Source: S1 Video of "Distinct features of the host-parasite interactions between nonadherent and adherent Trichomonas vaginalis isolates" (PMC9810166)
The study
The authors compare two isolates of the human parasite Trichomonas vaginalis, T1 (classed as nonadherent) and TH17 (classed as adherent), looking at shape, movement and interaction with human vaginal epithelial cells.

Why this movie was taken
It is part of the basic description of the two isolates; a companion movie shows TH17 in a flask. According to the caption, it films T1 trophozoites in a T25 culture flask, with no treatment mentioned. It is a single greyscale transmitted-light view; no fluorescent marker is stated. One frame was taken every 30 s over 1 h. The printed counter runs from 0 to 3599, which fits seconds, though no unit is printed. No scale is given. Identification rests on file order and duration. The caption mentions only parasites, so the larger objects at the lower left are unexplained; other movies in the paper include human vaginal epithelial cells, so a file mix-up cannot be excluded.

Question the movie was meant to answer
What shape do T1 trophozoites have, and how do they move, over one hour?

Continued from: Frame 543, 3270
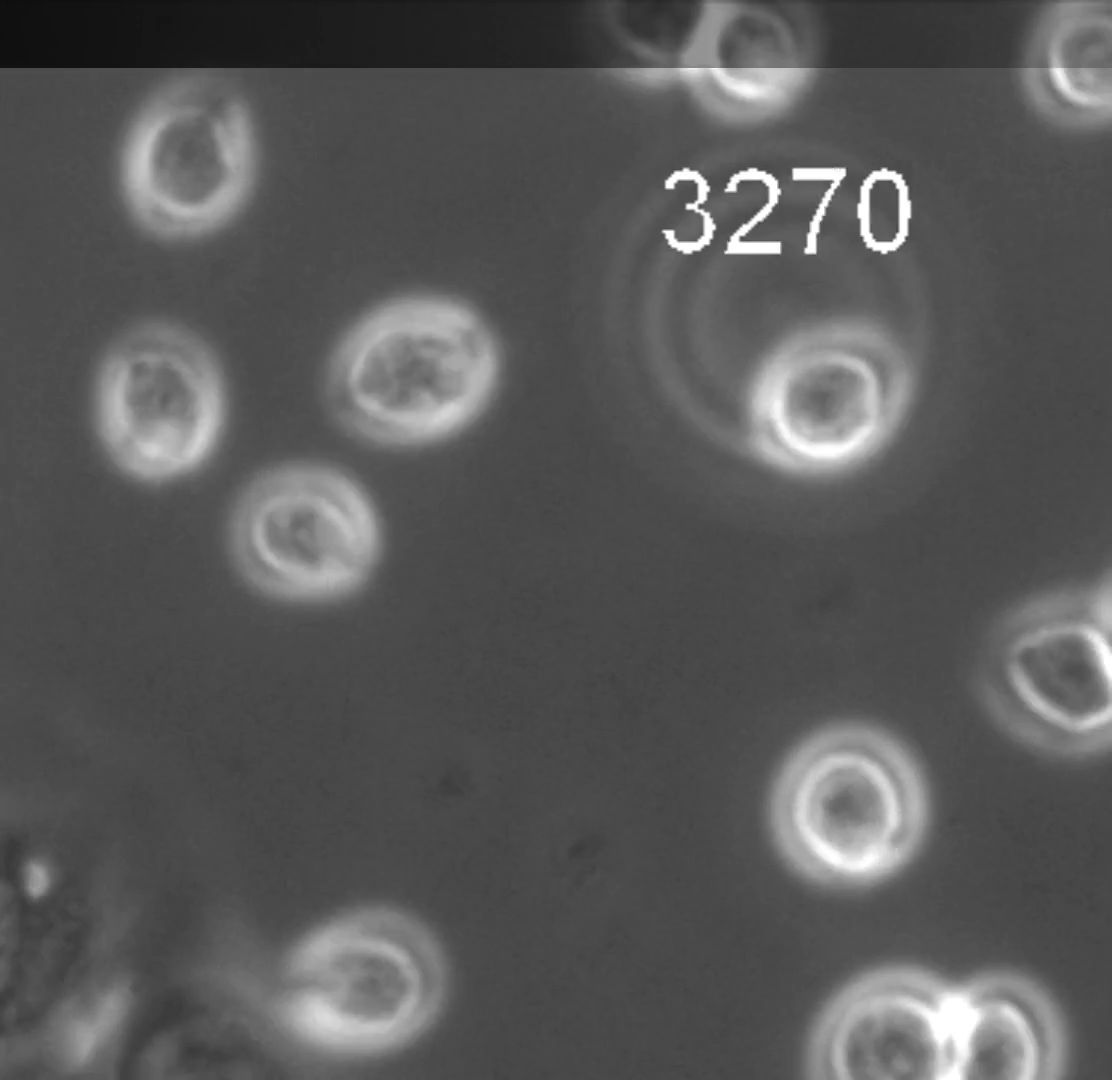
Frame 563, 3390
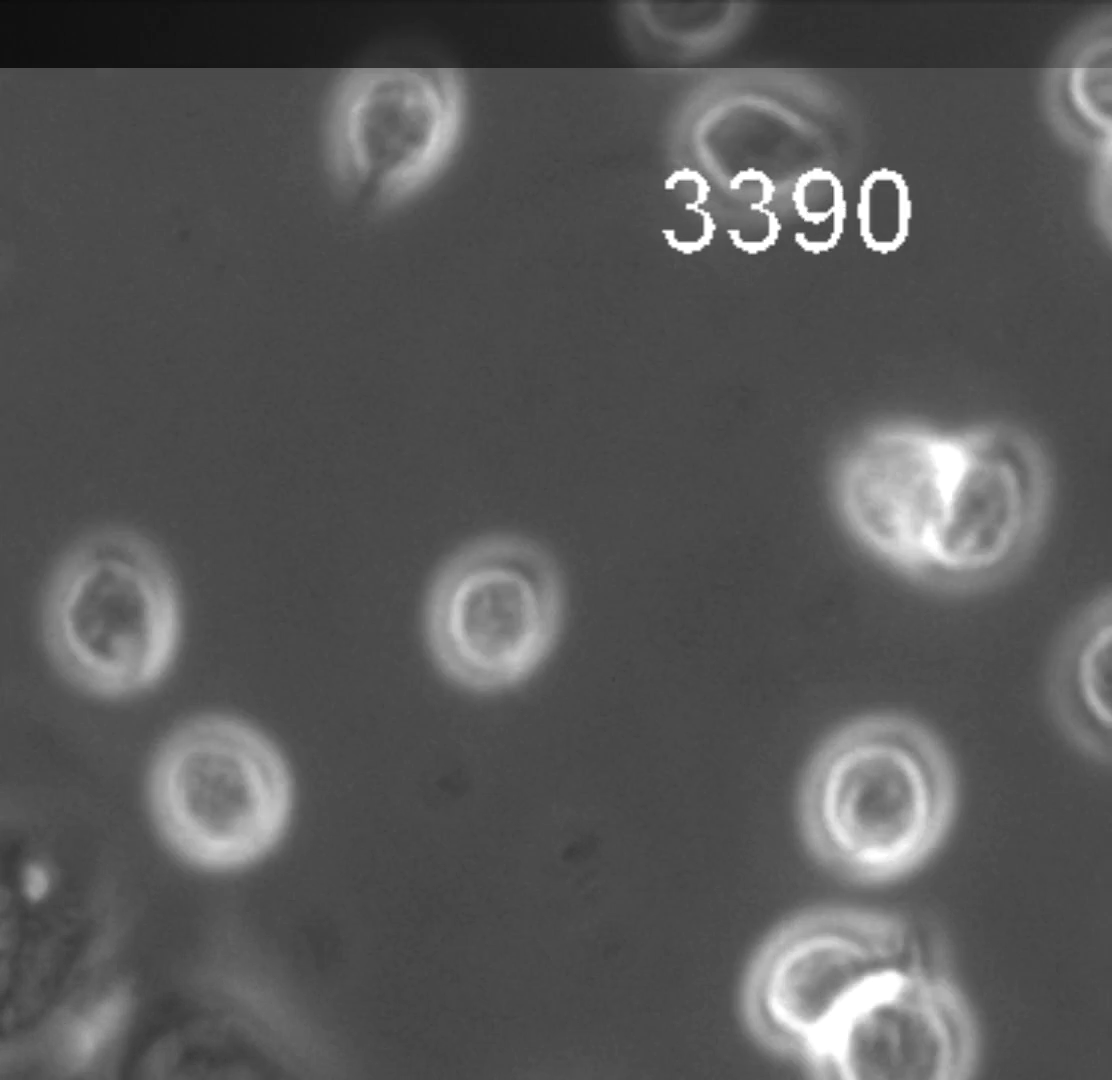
T1 trophozoites keep trading partners in the last minutes, with mild stickiness and probable flagellar pull still the simplest explanation. Two central ovoid cells meet by clock 3298 and pivot along a bright seam by 3327; the left-hand cells are all separate by 3390, though the longer last gap leaves their identities uncertain. On the right, a lone cell moves closer to two touching trophozoites by 3327. By 3390 a new pair has formed there, probably including it, with one member hazy as if partly lifted off the focal plane.

The bottom pair stays joined while reorienting, whereas the round cell above it barely shifts, again compatible with weak hold on the plastic or low flagellar effort.

The trophozoite beside the host-like process holds position through 3327, perhaps touching it, but is gone by 3390, so this encounter too was reversible. The host-like cells look unchanged, and no parasite flattens.

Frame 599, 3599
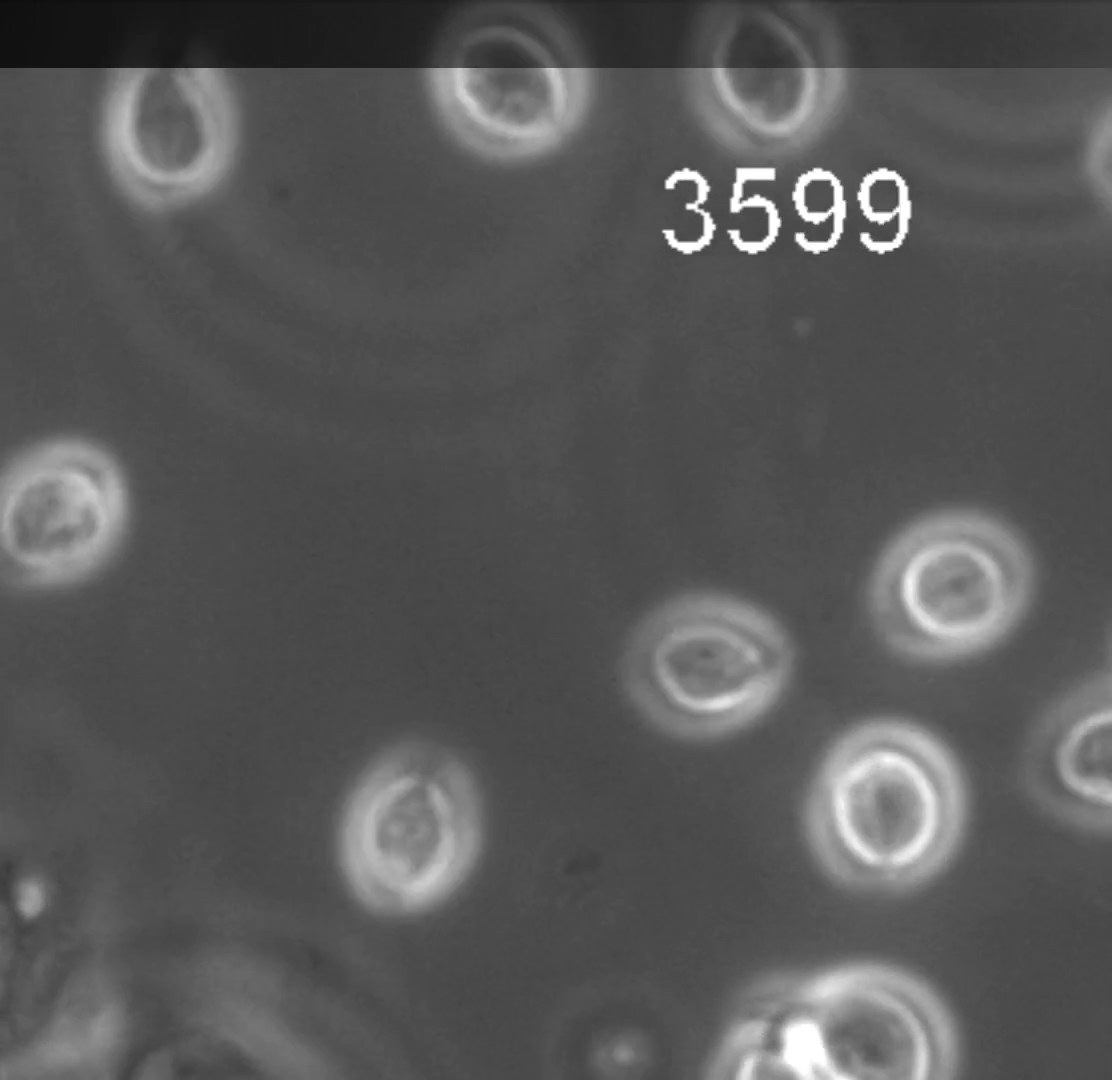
T1 trophozoites end the hour mostly as separate, compact cells that turn and wander near the floor. The right-hand pair has parted by clock 3450, its hazy member gone from view, probably lifting off. The bottom pair keeps a bright seam in every frame sampled through 3599, about three and a half minutes within this interval if the counter is in seconds, so stickiness remains uneven; the field edge partly hides one member.

One trophozoite leaves the vicinity of the host-like cells after 3480 and moves toward the centre in steps of under half a body length until 3570. At 3599 a cell lies about 1.7 body lengths back toward its starting point. If it is the same cell, it made an abrupt reversal by flagellar swimming, about six times the usual step on this floor. Replacement by a swimmer settling from above is also plausible, so the notch that trails at 3508 and would trail again at 3599 is weak evidence for the axostyle tip.

The round cell still barely moves. Rings across the host-like cells suggest a swimmer above them, not damage. In this field, T1 stayed unspread, motile and only transiently attached to the host-like cells.

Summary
T1 trophozoites behaved as compact, motile cells that met, pivoted against one another and released, with no visible progression toward spreading. Mild surface stickiness opposed by flagellar pull would explain this, though neither force was measured and flagellar beats were not resolved.

The five-cell chain present at clock 00 came apart by 116. About six cells packed together at 480, split into two rows by 507, and partly dispersed by 538. Other groups formed and broke around 990-1080, 1979-2070 and 2700-2879. Most contacts loosened within a minute or two, but one large cell at the lower edge kept partners far longer: a bright-seamed neighbour was present in every frame from 2340 to 2640, from 2760 to 3060 and from 3270 to 3599, about five minutes each if the counter is in seconds. Defocused cells suggest a suspended population exchanging with cells near the floor.

Trophozoites repeatedly visited the spread cells at lower left, whose large round nuclei suggest epithelial host cells although the caption does not mention any. One occupied the tip of a bright edge from 718 to 957 and was clear by 990; another overlay it briefly at 1170. No lasting attachment or clear host damage appeared. The bright strand between the host-like cells changed tilt and shape gradually over the hour, but loss of focus limits that reading. In co-culture elsewhere, T1 likewise stayed flagellate and met vaginal epithelial cells only randomly (PMC10434240).

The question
The movie answers shape fairly clearly and movement only partly. T1 trophozoites are round to ovoid, sometimes tapered or notched, and none visibly flattens into an amoeboid cell (00, 480, 1080, 2579, 3599). Changes between tapered and round outlines probably reflect turning.

Near the floor they shift, rotate and pivot around neighbours. The typical step is only about a quarter of a body length in 30 s, and nine in ten steps are below about three quarters, so these cells mostly jostle in place, while faster swimmers probably pass above and leave the sampled plane. Some barely travel at all: a round cell on the right stays within about one and a half body lengths from roughly 2250 to 3599, and a rim is visible at the lower-edge site throughout the hour. Displacement in differing directions beside fixed host-like cells supports active motility, probably flagellar. However, 30-s sampling cannot resolve flagellar beats, true speeds or continuous paths, and identities are often uncertain. One field without a scale cannot establish the isolate's typical behaviour.

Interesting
1. Contact lifetimes differ: many end within a minute or two, while the lower-edge pairs persist for about five. This could mean uneven adhesins, flagellar entanglement, thin membrane tethers (cytonemes, seen between parasites within clumps in other work, PMC10270686) or incomplete division. Poorly adherent strains generally do not form clumps in vitro (PMC10270686), so the six-cell group and its rapid loss would be a transient form of clumping. I am confident of the variation, not its cause. Faster imaging with membrane and flagellar labels, plus lifetime measurements with motility inhibited, could separate these.

2. Some cells stay in place without flattening, both on the plastic and, from 718 to 957, at a host-like edge, so weak capture may occur without the amoeboid change. Confidence is moderate for residence and low for binding, because halos can overlap and low flagellar effort would look similar. Confirming the host cells' identity, then combining confocal imaging with gentle flow, would test it.

3. Rim notches trailed in some moving trophozoites but led in another, and a thin dark spike trailed from one cell at 1738-1798. The companion movie of T1 on glass shows a pointed projection at one pole and flagella, so the spike is probably the axostyle tip, while a notch might mark the axostyle, flagellar base or undulating membrane. Confidence is low, given few tracked steps. High-speed imaging with tubulin and flagellar markers would identify the pole and its relation to swimming direction.

